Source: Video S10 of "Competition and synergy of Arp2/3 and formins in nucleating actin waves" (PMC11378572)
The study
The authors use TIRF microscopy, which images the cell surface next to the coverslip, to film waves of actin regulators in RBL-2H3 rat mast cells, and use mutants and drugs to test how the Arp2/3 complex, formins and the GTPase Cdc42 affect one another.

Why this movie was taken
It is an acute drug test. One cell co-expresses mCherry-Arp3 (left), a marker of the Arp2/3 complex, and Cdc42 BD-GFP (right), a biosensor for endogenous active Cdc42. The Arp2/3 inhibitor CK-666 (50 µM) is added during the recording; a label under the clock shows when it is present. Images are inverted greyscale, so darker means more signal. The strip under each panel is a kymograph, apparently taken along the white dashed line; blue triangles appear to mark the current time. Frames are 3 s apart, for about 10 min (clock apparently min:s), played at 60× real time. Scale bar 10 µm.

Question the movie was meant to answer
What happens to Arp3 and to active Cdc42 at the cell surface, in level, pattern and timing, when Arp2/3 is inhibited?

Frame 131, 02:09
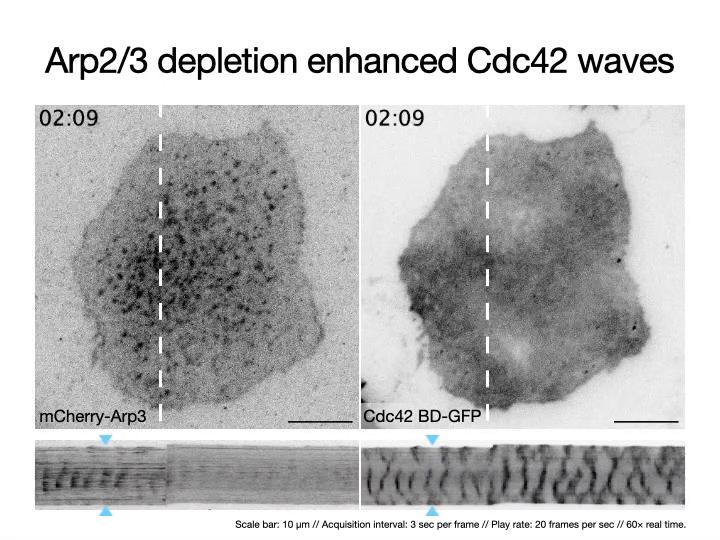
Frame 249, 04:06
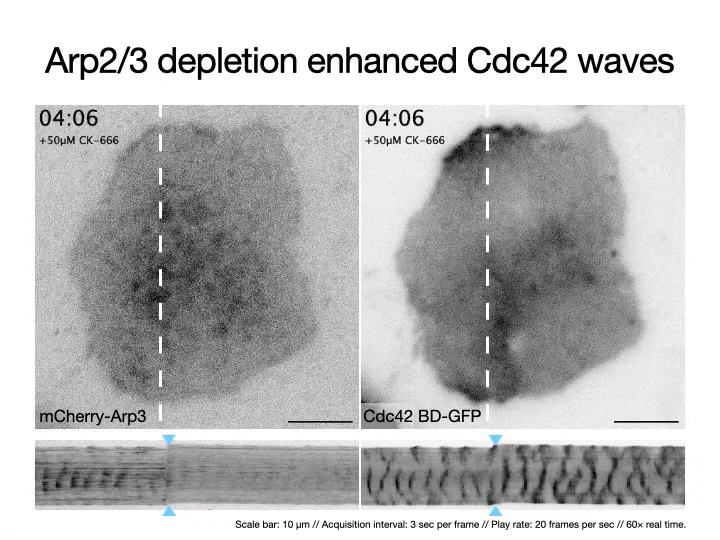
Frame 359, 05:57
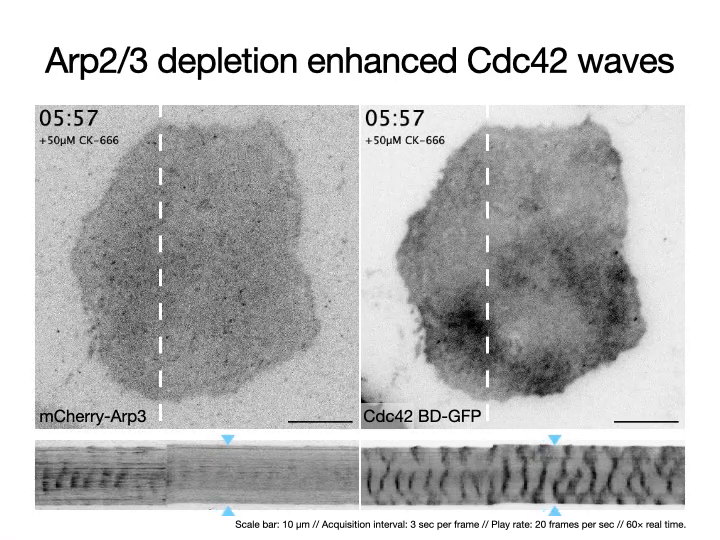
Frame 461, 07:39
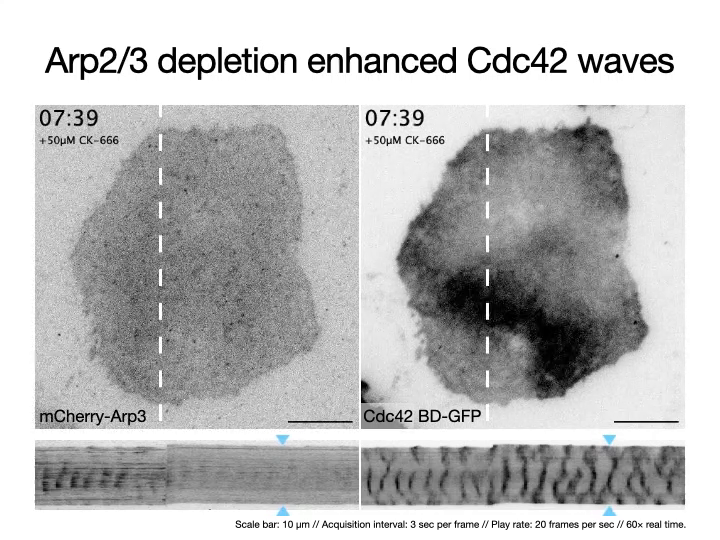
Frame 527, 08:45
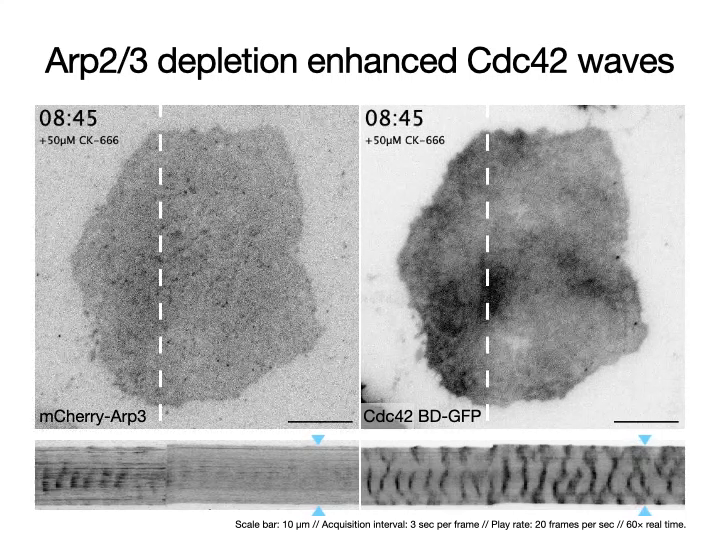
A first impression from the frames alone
Cell-wide synchrony is transient while high Cdc42 amplitude persists: two separable responses to CK-666 addition. Active Cdc42 surges over most of the membrane at 04:24, about 05:00 and 05:36. It then breaks into patches and travelling bands (05:42, 06:15, 07:39), yet local peaks stay stronger than baseline to the end. A lasting loss of branched actin explains the lasting amplitude, but not why synchrony fades within a few cycles. A possible reading is that the addition itself (fluid flow, the focus jolt, or abrupt loss of actin) reset the phase of many regions together and they then drifted apart, while Arp2/3 loss independently raised amplitude. The alternative is gradual adaptation of the network to the drug.

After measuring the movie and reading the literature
Cdc42 waves briefly aligned in one cell
In one filmed mast cell, patches of active Cdc42 rose and fell partly in step for three cycles after a branched-actin blocker was added and then fell out of step while staying strong; a second cell given the drug twice, with a different marker, did not show it.

The synchrony is seen in one cell at one drug addition. It did not repeat at two additions in a second cell carrying another marker, and the tests that would name its cause (vehicle addition, slow infusion, more Cdc42 cells) cannot be run on these movies.

In the S10 cell, active Cdc42 normally crosses the ventral membrane as out-of-phase patches, so the cell average hardly moves. After CK-666 arrives at about 4:06 the average swings three times, peaking at 264, 300 and 339 s at 140-143 grey levels against at most 121 before [9,19]. A synchrony index rises from about 0.03 (maximum 0.055) to 0.19 and is near 0.04 by 370-390 s; cell quadrants go from slightly anticorrelated to +0.48 and back [9,32]. Local oscillation SD meanwhile steps from 16-19 to 25-28 and stays there [9]. So, for this cell, the reader's separation of fading synchrony and lasting amplitude holds.

It needs narrowing. Less than a fifth of local variance is shared. The centre of the cell keeps more synchrony late (0.17-0.22) than it had before (0.09-0.14) [32]. Frame-by-frame peak coincidence is no higher than at some pre-drug moments, and Kuramoto order overlaps its pre-drug range [19].

Focus disturbance alone does not explain it: the index is still 0.168 when the first surge is omitted, and Arp3 mean and footprint do not follow the surges [21,32].

The cause is inferred. The account I favour, at about 40%, is that abrupt Arp2/3 loss raised Cdc42 excitability everywhere, so regions fired together and then drifted apart. The paper's proposed Arp2/3-SHIP1 brake would permit this [15], and in Dictyostelium a lowered threshold synchronises the cortex, though late and without a reported fade [39]. Against it, movie S8 showed amplitude rises at both additions with no synchrony above baseline, and there even the amplitude decayed in about 4 min [36]. My phase-reset regression was inconclusive [21]. Chance remains at about 25%, because S8 reached 0.125 before any drug and an untreated Cdc42 cell 0.098 [36]. Fluid addition as the resetting event remains at about 20%: S8's larger image shifts argue against it, but in another cell and marker.

The paper reports higher Cdc42 amplitude and longer period, pooled before and after [10,15], and shows this cell's kymograph without measuring coherence (Fig 7B) [23]. In Fig S6C, at higher dose, coherent bands along one line seem to persist for minutes, so fading may not be general [24].

What is left as new is small: a two-minute synchrony episode after Arp2/3 inhibition in a single cell, of a kind already known from lowered-threshold cortical waves. Coherence over time in the authors' 12 Cdc42 cells at 50 µM, plus vehicle additions, would settle it.

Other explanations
1. Chance run of in-phase cycles, about 25%. For: n = 1 event; S8 reached 0.125 spontaneously and untreated Cdc42 0.098 [36]; 0 of 2 S8 additions. Against: 3-4 times this cell's own pre and late maxima, starting at the addition [32].
2. The addition itself (flow, temperature, jolt) reset phases and the drug separately raised amplitude, about 20%. For: coincidence with a 7 px shift and about 15 s blur [9]. Against: shifts of about 20 and 6-8 px in S8 gave no synchrony, but with another reporter and cell [31,36]. Vehicle control missing, so not excluded.
3. Gradual adaptation to the drug, about 10%. For: smooth decline of the index; autocorrelation peak 36 then 42 s [19]; amplitude does decay in S8 [36]. Against: no amplitude decay in S10 [9,21].
4. Focus or membrane-height artefact, about 5%. Against: surges 2 and 3 follow refocus; Arp3 mean (r = -0.08) and footprint area (r = 0.18) do not follow Cdc42 [21]. The first surge's height may be partly affected.

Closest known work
PMC6413885 (opened, passages [39]), nearest: Dictyostelium; about 10 min after PIP2 is lowered, wave triggering synchronises and the cell becomes a 'giant oscillator'; low-threshold models oscillate synchronously. Same: global excitability change gives synchrony. Differs: late and not described as fading; not Arp2/3.
PMC11378572 (source, opened [5,15,20]): same drug and cell; amplitude and period, no synchrony.
PMC10985548 (opened, passages [38]): same lab, 50 µM CK-666; N-WASP and actin waves persist with slightly more LifeAct.
PMC5904302 (opened, passages [37]): coupled-oscillator review; amplitude and frequency can be perturbed separately in mast cells.
PMC13281794 (search abstract only): mitotic mast-cell Cdc42 waves.
Left as new: an immediate, roughly 2-min synchrony episode after Arp2/3 inhibition, in one cell.

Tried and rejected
Optical artefact as sole cause: rejected [9,21,32]. By-product of larger amplitude: rejected, since the index is amplitude-normalised and falls while amplitude stays high [32]. Larger wave domains only: correlation beyond 10 µm becomes uniformly positive (+0.09 to +0.13) in the event, otherwise -0.13 to +0.05 before and -0.10 to +0.08 after [19]. Phase-reset regression: inconclusive [21]. Repeat in S8: not found, with or without registration [31,36]. Peak-coincidence per frame and surge recruitment: no difference, so these do not support the claim [19,32]. Period lengthening: peak-picking failed to reproduce it (median 39 s before, 36-39 s after, probably biased against weak pre-drug peaks); autocorrelation gives 24, 36, 42 s, as in the paper's direction [19,21].

